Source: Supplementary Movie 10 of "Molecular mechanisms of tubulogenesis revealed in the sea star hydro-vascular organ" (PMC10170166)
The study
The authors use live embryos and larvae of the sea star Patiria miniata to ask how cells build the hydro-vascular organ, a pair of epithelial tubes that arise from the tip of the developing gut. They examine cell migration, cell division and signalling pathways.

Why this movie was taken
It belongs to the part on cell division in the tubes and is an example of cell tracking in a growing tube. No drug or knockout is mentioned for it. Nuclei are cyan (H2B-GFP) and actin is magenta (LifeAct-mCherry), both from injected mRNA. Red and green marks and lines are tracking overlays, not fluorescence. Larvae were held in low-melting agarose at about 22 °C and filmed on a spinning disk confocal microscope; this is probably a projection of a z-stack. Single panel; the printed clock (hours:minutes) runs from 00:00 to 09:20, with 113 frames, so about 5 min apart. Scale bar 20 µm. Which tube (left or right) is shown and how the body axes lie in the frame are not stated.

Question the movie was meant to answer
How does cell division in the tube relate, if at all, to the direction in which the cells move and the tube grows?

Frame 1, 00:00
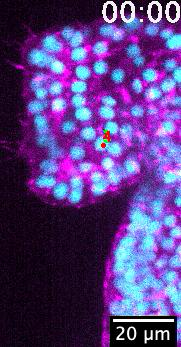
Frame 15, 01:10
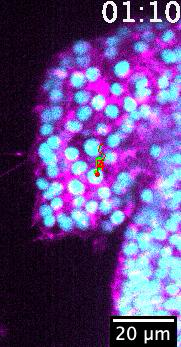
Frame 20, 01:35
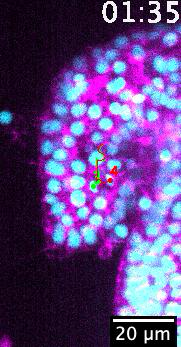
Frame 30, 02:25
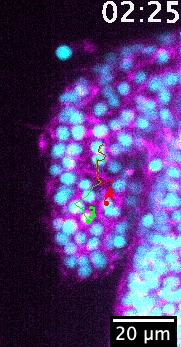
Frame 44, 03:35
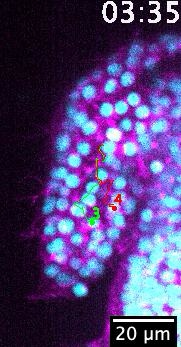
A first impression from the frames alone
A free cell is joined to the tip's outer corner by an actin process just as the fastest tip advance and narrowing begin. Seen: at 01:50 a bright free nucleus lies off the outer corner of the tip, and a continuous LifeAct-rich process runs between it and the tube. By 02:05-02:25 the tip has advanced and changed from blunt to tapered. The notes report the shape change but not this bridge. Inference: a mesenchyme cell could pull on, anchor or signal to the leading cells. One coincidence does not show cause, and the process could belong to either cell.

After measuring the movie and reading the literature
Wandering cell briefly touches a growing tube
In one sea star larva a free cell is joined to the corner of a growing tube by a thin actin strand for about 10-15 minutes, but the tube's fastest advance came before this contact, so nothing here shows that the cell drives it.

What would prove or disprove a pull by the free cell - depth in the z-stack, cutting the strand, many larvae - cannot be done with this movie. What can be checked is whether the strand exists and whether its timing fits. It exists; the timing does not fit well.

At 01:45 a free cell beside the growing tube becomes joined to the tube's outer corner by a thin actin strand, clear of background in three consecutive frames and gone in the next. Movie 9 shows the same larva on the same clock. There the cell arrives from the far side of the body cavity with its own actin-rich front, meets a corner that already bore a spike, is linked for 10-15 minutes, then rounds up and moves on. Both partners seem to contribute, but a projection cannot prove contact.

The tip advanced fastest at 00:50-01:20, at about 16-17 um/h, 25 minutes before the strand, and slowed to about 9 um/h around it. The other tube sped up in the same early period and the gut slid the same way by 4-5 um, so part of the burst belongs to the whole organ.

Three strands could be picked by eye in this one larva. Tip speed was higher after the contact than before in one of three, and the mean change was no different from chance, although the same test found the early acceleration. Three events give little power, so this is a failure to find an effect, not proof of none.

Some measurements lean the other way. The contact window is still among the fastest tenth in Movie 9; a small second rise in speed occurs around the strand, though the opposite tube rises too; and while the edge began to move inward before contact, about half of the temporary taper built up during or just after it. The corner moved away from the free cell over this time, which does not suit a sustained outward pull. An inward step after the strand vanished could be recoil, but a similar step came before the strand was complete.

The paper shows tube filopodia and cells leaving the tube. In the figures and passages I looked at, including Supplementary Figs 2 and 3, it does not describe strands to free cells. Mesenchymal filopodia in echinoderm gastrulation are classical (cited). I read this as an ordinary brief encounter, seen in one larva; its cause and effect are untested.

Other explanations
(a) The free cell pulls or anchors the tip: about 7%. For: second rise in speed and taper around the strand; inward step of about 6 px when it is lost (51 to 57, frames 25-26), which could be recoil; rise after the 04:40 strand. Against: peak is earlier; the right tube also rises; a similar step (40 to 48, frames 19-21) came before the strand was continuous. (b) Projection overlap without contact: about 15%. For: maximum projection, 3 um steps. Against: the strand bends with both partners over 3 frames. (c) Signalling through the strand: untestable here. (d) A tube cell that has just left and is still attached: about 3%. Against: this cell enters from the far side of the blastocoel in frames 19-21. A different cell does leave the tip in frames 53-58, so the 04:40 strand may be of this kind.

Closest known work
Nearest, opened: PMC10170166 (source): same larva, tube filopodia and EMT cells. Left as new: only the description of a brief strand between a free cell and the tube corner (3 seen, one larva). PMC10396339 (opened, passages): Patiria immune-like mesenchyme, possibly derived from right coelom; a candidate identity, no contact dynamics. PMC9521734 (opened, passages): review that cites Hardin 1988 (secondary mesenchyme studied by laser ablation) and Miller 1995 (thin filopodia in sea urchin gastrulation); those originals not opened. PMC6611798 and PMC3018482 (search listing only): myeloid cells that influence vascular tip cells or sprouts, an analogue for signalling.

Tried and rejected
Automatic search for all bridges in Movie 9: missed the known strand and flagged cells with no clear strand, so no contact rate is given; the 3 events were chosen by eye. First tip outline merged with gut and scale bar; the replacement still fails at some thresholds and frames (11, 44-46, 62+), so later speeds were taken from Movie 9. Gut drift differs between crops and the shift control returned 2.7 of 3 px, so gut-corrected speeds are approximate.

